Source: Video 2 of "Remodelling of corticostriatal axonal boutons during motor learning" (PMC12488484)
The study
The authors train head-fixed, awake mice for about two weeks to push a lever after a sound cue for water, and use two-photon imaging through a chronic window to follow axons from primary motor cortex (M1) and their boutons in the dorsolateral striatum. Pushes between trials are not rewarded.

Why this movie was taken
It shows the basic recording, the same field of view in one wild-type (C57BL/6J) mouse early (left, day 1) and late (right, day 11) in training. M1 neurons were sparsely labelled by AAV with the calcium indicator GCaMP6s (greyscale, brighter when calcium rises). Below each image, against time: cue onset (blue bars), lever position in mm (grey trace), reward delivery (red bars, "Rewd"). The two sides are separate sessions, each with its own behaviour. Imaging about 15 frames per s; printed clock 0 to 84.642 s. Scale bar 20 µm.

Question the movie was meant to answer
What calcium activity do these axons and boutons show during the task, how does it relate in time to cue, lever movement and reward, and does it differ between the two sessions?

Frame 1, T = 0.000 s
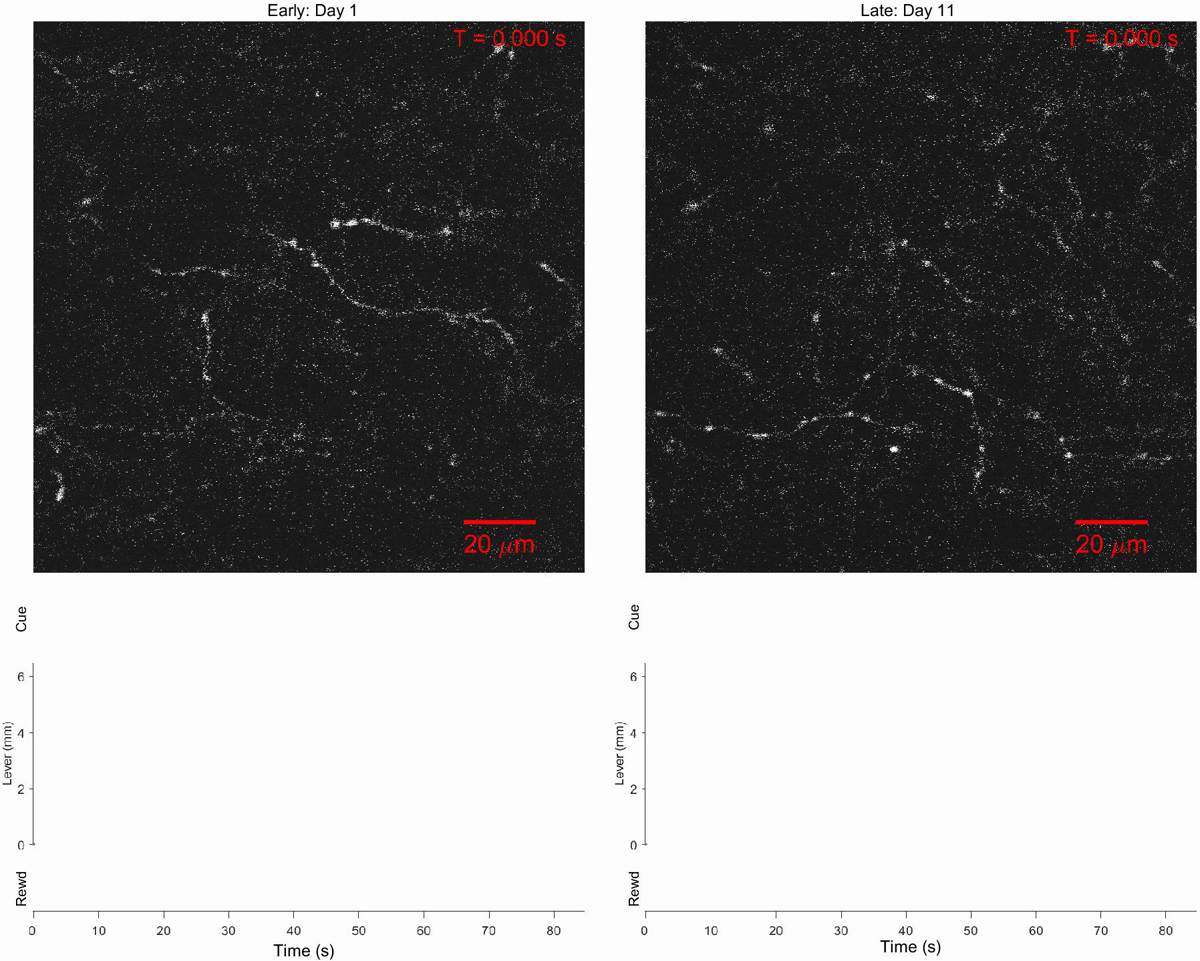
Axons of M1 pyramidal neurons cross the dorsolateral striatum here as thin processes beaded with boutons, the swellings where they release glutamate, mainly onto spiny projection neurons. When a spike travels down from cortex, voltage-gated calcium channels open and calcium enters, triggering release. GCaMP6s binds that calcium and brightens, but it decays over roughly a second or more, so closely spaced spikes blur together. The signal therefore reports cortical output arriving in striatum, not the striatal cells' response. The experiment asks whether this input follows cue, push or reward, and whether training changes that.

At time zero no cue, lever or reward trace has been drawn, so activity cannot yet be tied to behaviour. On day 1 a long axon through the middle of the field and a shorter beaded one beside it stand out, while most others are barely above noise. On day 11 the long axon's path is still marked by a few dim boutons, and a different beaded axon lower in the field is brighter, along with a downward-running branch and an isolated bright spot, perhaps a bouton whose axon is dim or out of focus. These bright segments may be active now or simply hold more indicator; one frame cannot separate these, nor show learning.

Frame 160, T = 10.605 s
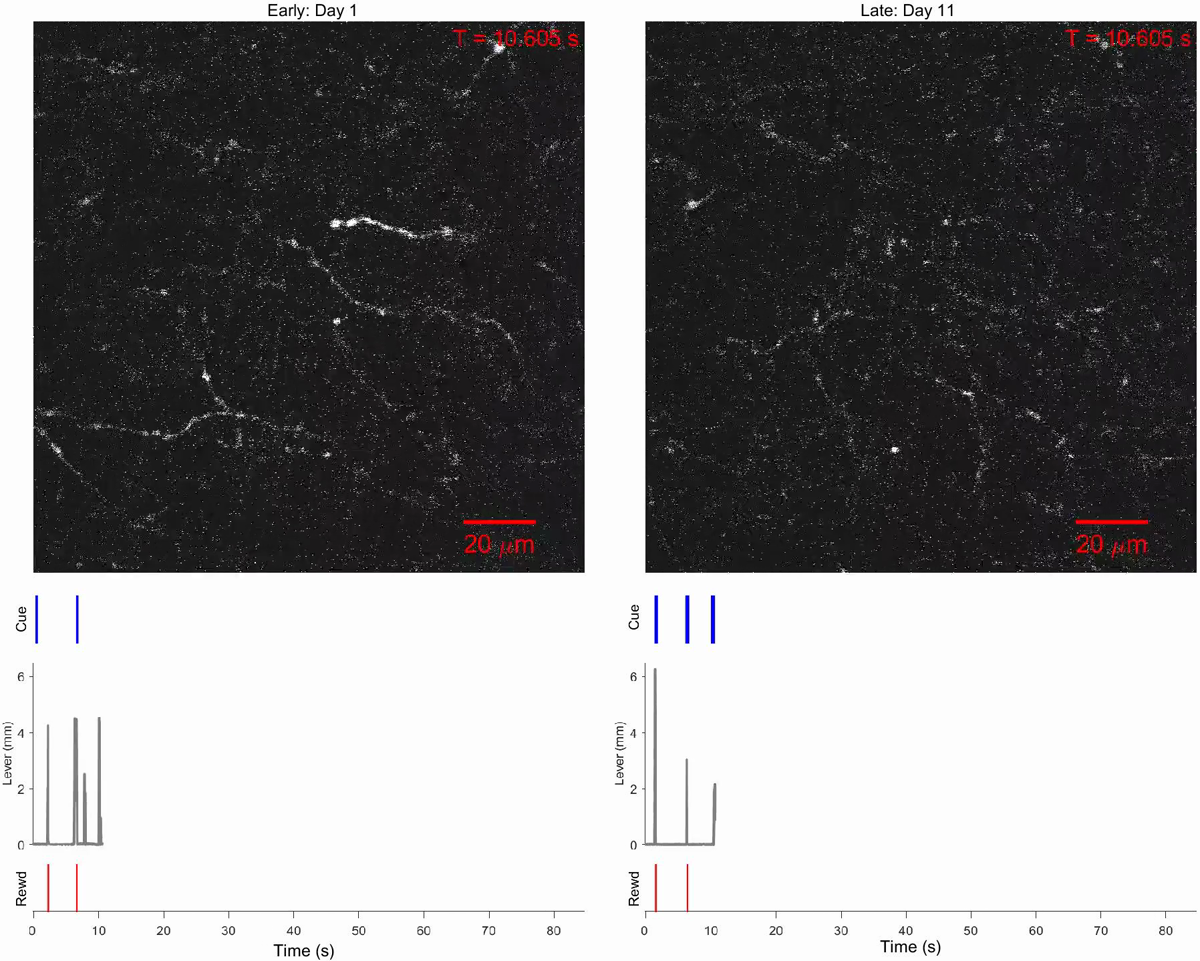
On day 1 the cortical input arrives in bursts shared by several axons. Just after the second rewarded push, near 7 s, the wavy axon in the lower field is still dim. It and many neighbours begin to brighten together at about 8.3 s and shine along their lengths by 8.8 s, as expected when spikes invade a whole arbor. That is about half a second after a smaller, unrewarded push began, but also only 1.7 s after reward, so the push is the nearest event while licking could still contribute. At 10.6 s, just after another unrewarded push, many neighbours have faded but this axon remains bright. A descending process that meets it was lit alone at the start, so it is probably a separate axon crossing there. The short beaded axon brightens over the first 5 s and stays bright.

On day 11 the two completed pushes fall close to cue and reward, so their effects are hard to separate, and no comparable field-wide burst appears. A third push is beginning, perhaps too recently for GCaMP6s to report it. The lower beaded axon fades after about 4 s, showing its early brightness was calcium activity, and its path matches day 1's wavy axon, so it is probably the same one. The isolated spot does not change, so its brightness is probably not a calcium response.

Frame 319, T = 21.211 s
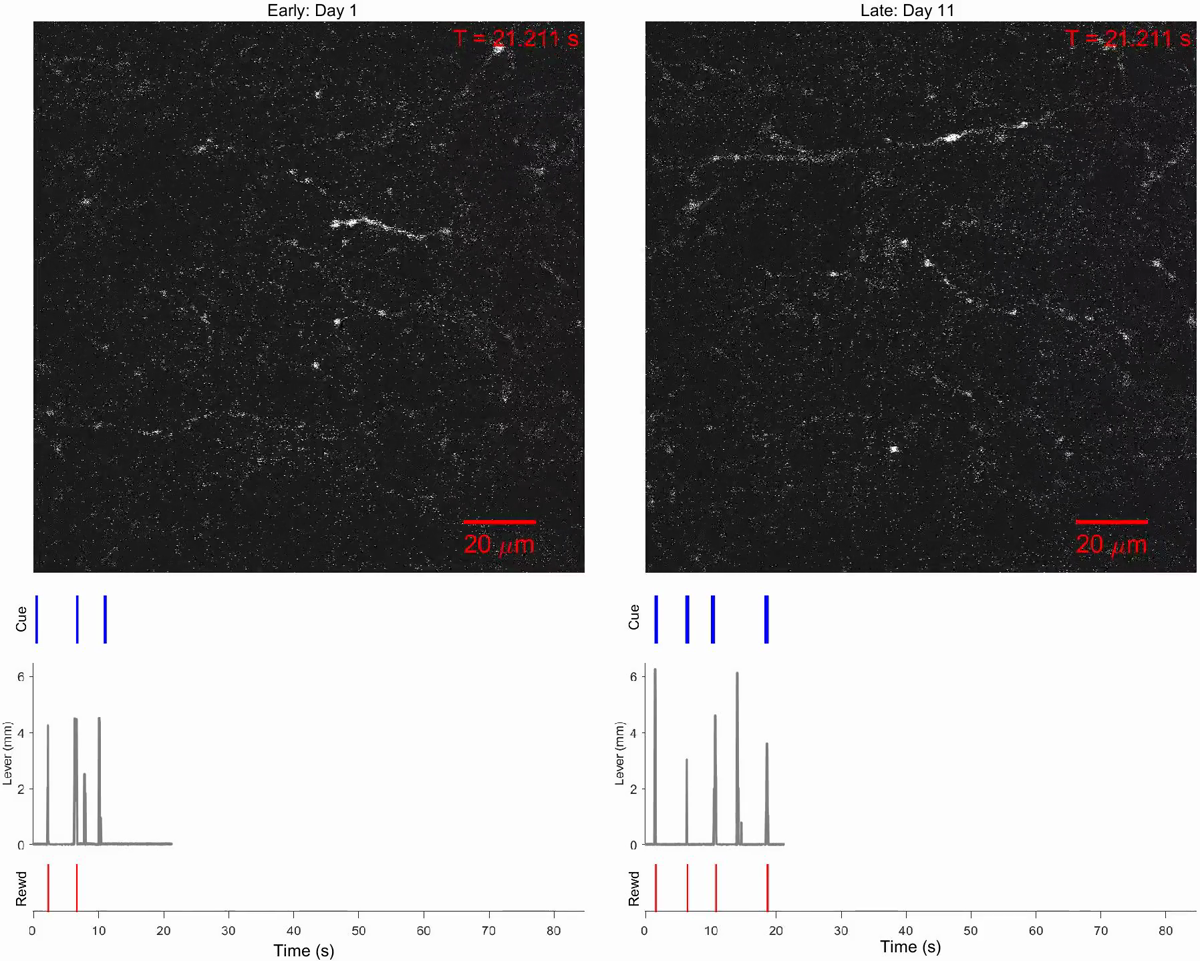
On day 1 a second shared burst gives way to near silence as the mouse stops pushing. It begins at about 10.6 to 10.8 s, some 0.7 s after the unrewarded push began and no later than the cue, which has not yet drawn a push. The cue therefore probably did not start it, and no reward arrived with it; the push or unrecorded movement is the likelier driver. By 12.4 s the wavy axon, the long middle axon and many neighbours are bright. The wavy axon then fades over several seconds, while an upper-right axon is still fading at 21 s, so firing is not identical. The short beaded axon loses about a third of its brightness between 14 and 21 s. That slow fall shows its brightness is not simply fixed indicator; firing that wanes, or slow calcium clearance, could produce it.

On day 11 different axons light on different occasions. Several brighten moderately after the rewarded third push, and the lower-right axon from about 15 s, a second after an unrewarded push. A previously silent upper axon starts at 19.8 s, about a second after the next rewarded push. The long middle axon peaks near 21.6 s, about 3 s after that push, as it did after the first two rewarded pushes but not the third. Such a lag may reflect licking or reward consumption.

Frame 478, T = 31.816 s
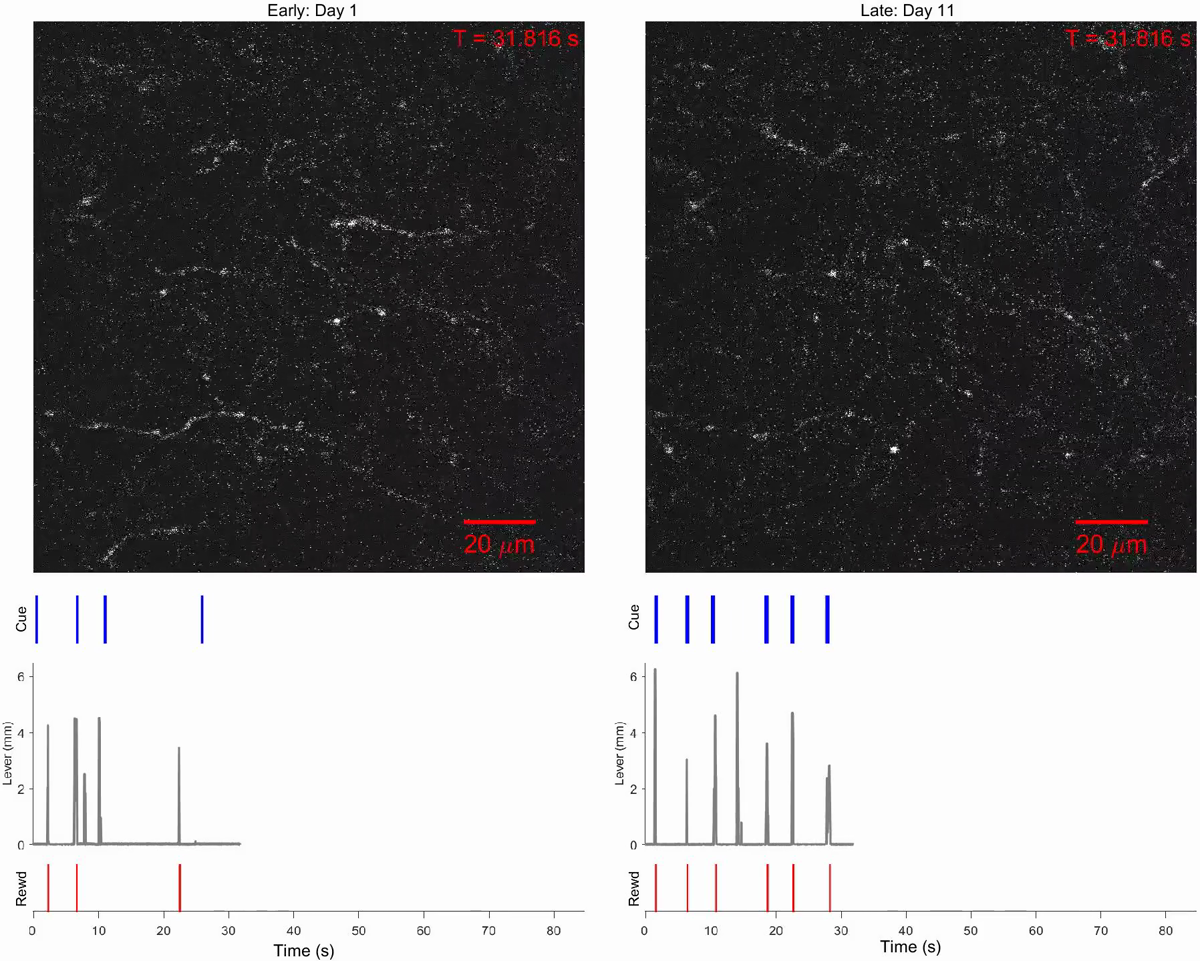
On both days a rewarded push can be followed by activity in several cortical axons. On day 1 the field is still nearly silent at 23.0 s, just after the 22.4 s push, but the wavy and long middle axons start near 23.4 s and are bright by 24.8 s. Neighbours join by 26.6 s, one middle axon starting just as a new cue sounds, which draws no push here. This burst is much smaller than the two that followed unrewarded pushes. The 22.4 s push earned reward without a new cue, so the trial cued at 11 s probably stayed open.

On day 11 a short axon near the left side peaks within half a second of the 22.5 s push and again about 1.4 s after the next. The wavy axon lights by 24.8 s, dims, then rebrightens modestly by 30.0 s, and the long middle axon peaks about 3 s after each rewarded push, at 25.4 and 31.0 s. Before the cue and push at about 27.6 s, a vertical axon crossing the middle of the field starts at 26.2 s, followed by two lower axons by 26.8 s. Different M1 neurons thus probably carry different signals: preparation or anticipation, movement, and licking or outcome.

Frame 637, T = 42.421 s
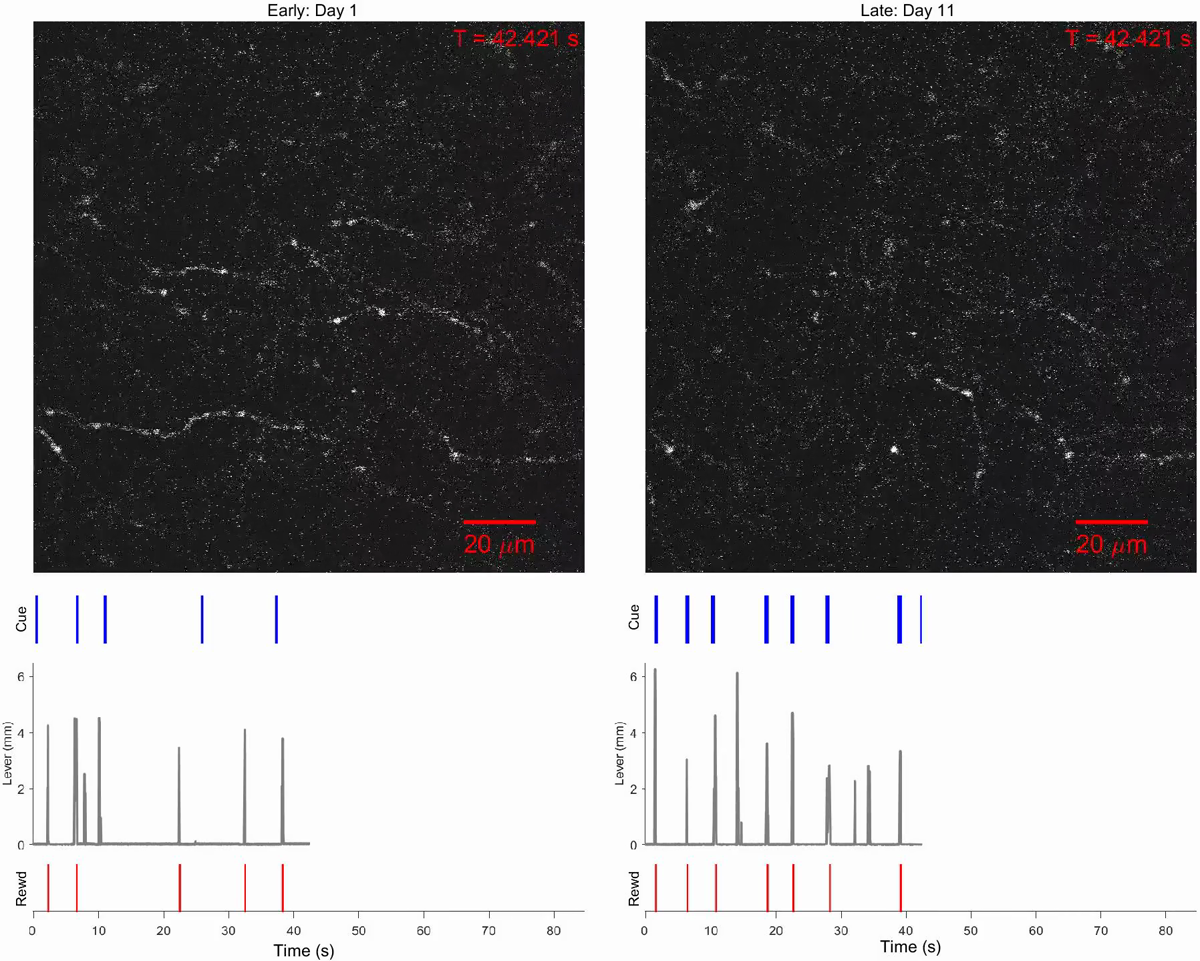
On day 11, cortical input builds before the trial rather than only after the push. Following two unrewarded pushes at about 32 and 34 s, the downward-running axon seen at the start brightens from 35.4 s. Its lower-right neighbour flares from about 37.6 s and is brightest at 38.7 s, just as the cue begins and before the lever moves. Because the rise starts a second before that cue, push and reward, none of them caused it. Anticipation, preparation, unrecorded movement or licking could. After the rewarded push at about 39 s, it fades.

On day 1, the long middle axon brightens over 2 to 4 s after the 32.5 s reward, then dims by 38.8 s, just after the next rewarded push. About 2 s after that push, the wavy axon lights together with a lower-right axon, whose path matches the one active before the cue on day 11. One episode per session cannot establish a learned shift.

The short beaded axon has faded smoothly for nearly 30 s, to about a quarter of its earlier brightness. A single GCaMP6s response decays in roughly half a second (PMC6664352), so this tail needs either firing that slowly wanes or calcium that this axon clears unusually slowly.

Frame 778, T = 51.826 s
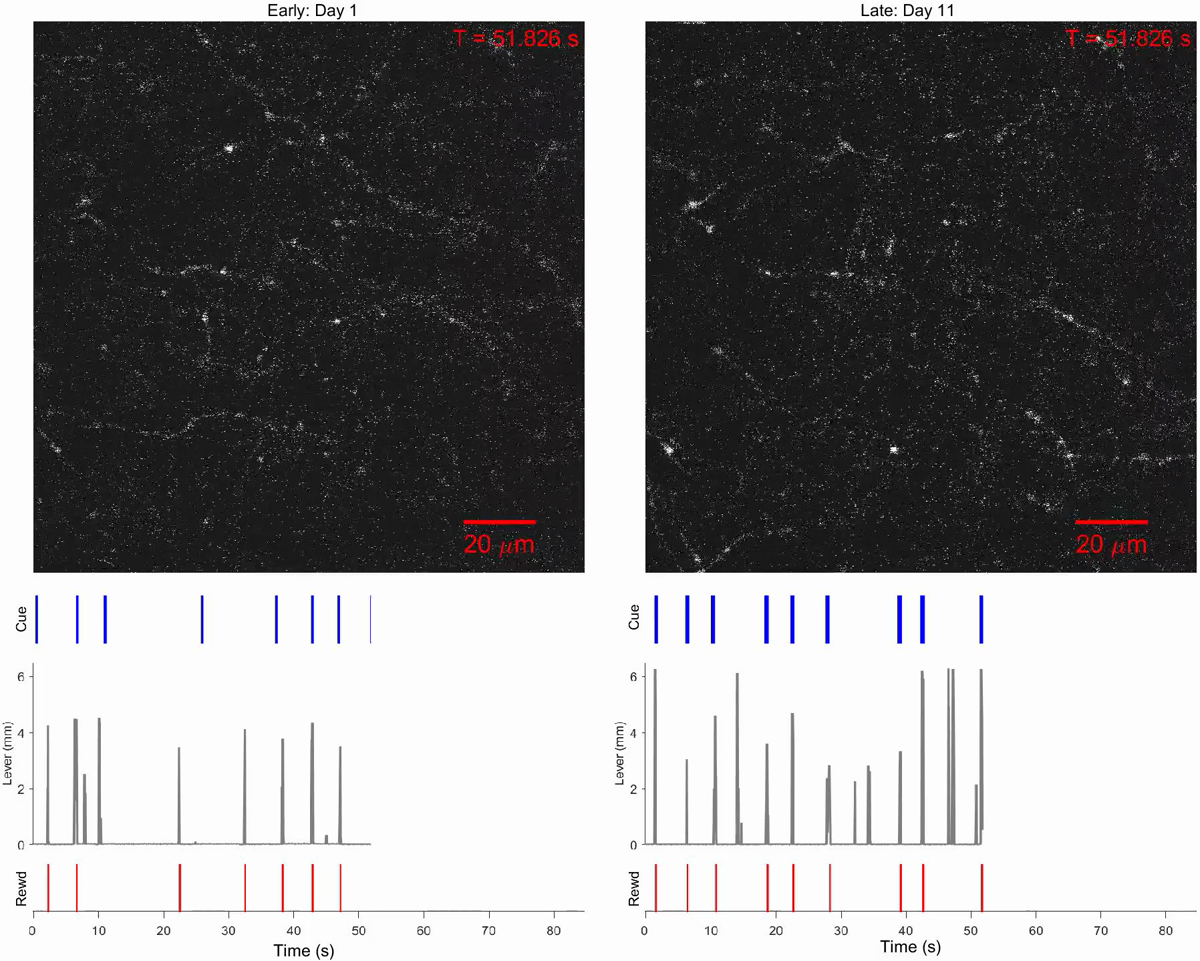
Most M1 axons fall quiet on day 11 after two unrewarded pushes at 46 to 47 s, and activity before those pushes leaves their role open. The upper axon starts at about 45.4 s, nearly 3 s after reward and about a second before the next push, and by 47.0 s it shines along its length as the downward-running axon dims. Its earlier episode began about a second after a rewarded push, so delayed outcome activity and preparation remain equally plausible. By 50.2 s the field is nearly silent apart from a bouton near the left edge that lit at about 48.6 s. At 51.8 s a few axons return weakly, too soon to be answering the reward 0.2 s earlier; the small push at 50.8 s or preparation fits better.

On day 1, two cued, rewarded pushes at 43 and 47 s produce no new field-wide burst. The wavy axon stays bright through them and then fades, while a descending process and a bouton at the left edge are bright by 45 s. One upper bouton lights from about 47.5 s, just after the second push. A diagonal axon starts at about 51.4 s, before the cue near 51.8 s, so that cue did not trigger it.

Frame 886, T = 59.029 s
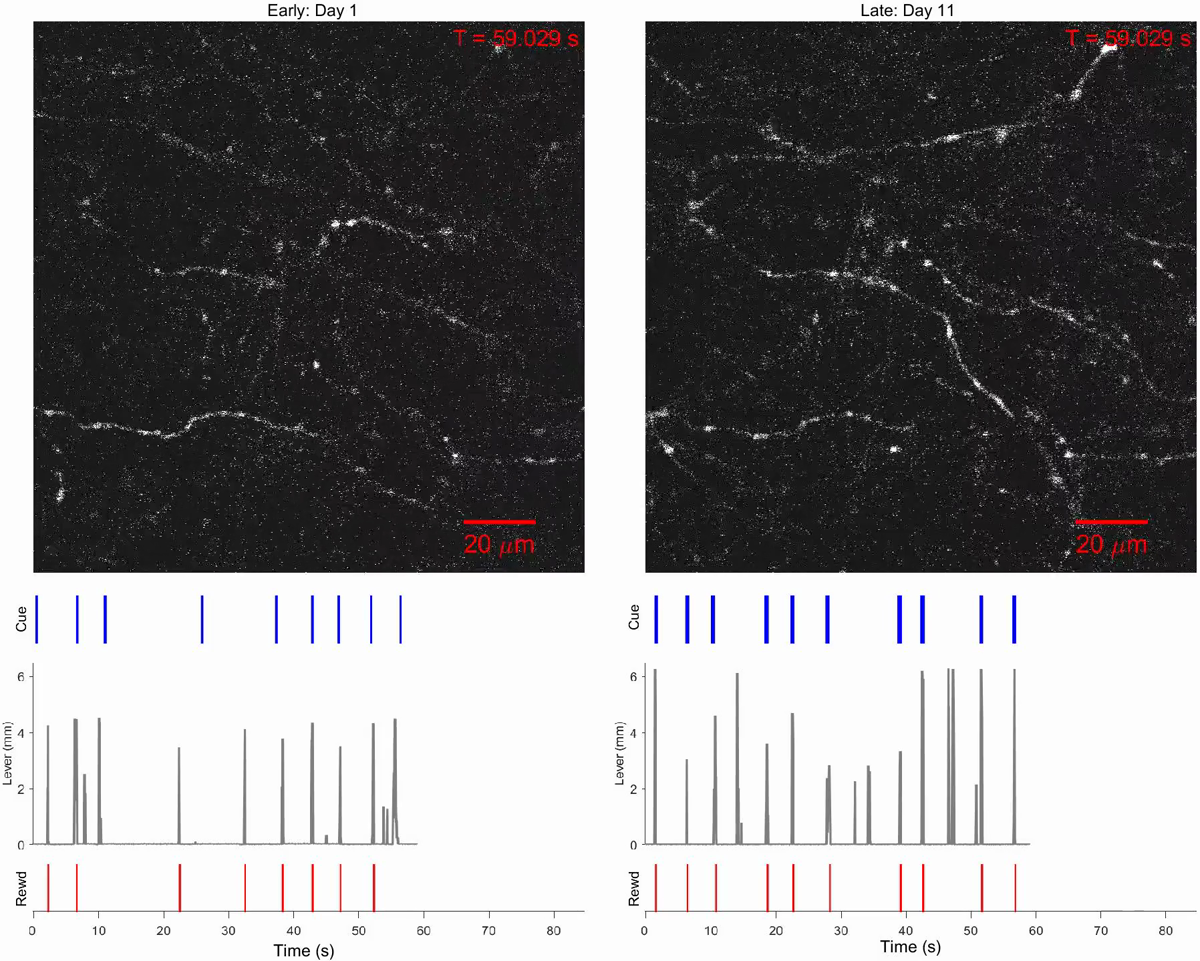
M1 output on day 11 arrives in sequence around one trial. The upper axon starts again at about 52.6 s, a second after the previous rewarded push, is bright by 54.2 s and stays so. In two of three episodes it has begun about a second after a rewarded push, so it fits movement or outcome better than preparation. The lower-right axon is different: it starts near 55.4 s and peaks at about 56.3 s, as the cue begins, as it did near 38.7 s; preparation, anticipation or unrecorded movement could drive it. By 59.0 s, about 2 s after push and reward, it has dimmed. The wavy axon, a middle axon that bends downward, an upper-right axon and the long middle axon are now bright, so day 11 also has a field-wide burst. The bending axon stayed dark through nine earlier rewarded pushes, so it does not simply report each push or reward.

On day 1, the diagonal axon peaks at 55.3 s, as a large unrewarded push starts and after two small ones. It fades as the wavy axon and the one with paired boutons start at about 56.0 s, joined by many others by 58 s. They start nearly a second after that push began and just before the cue, with no reward, so the pushing is the likelier driver.

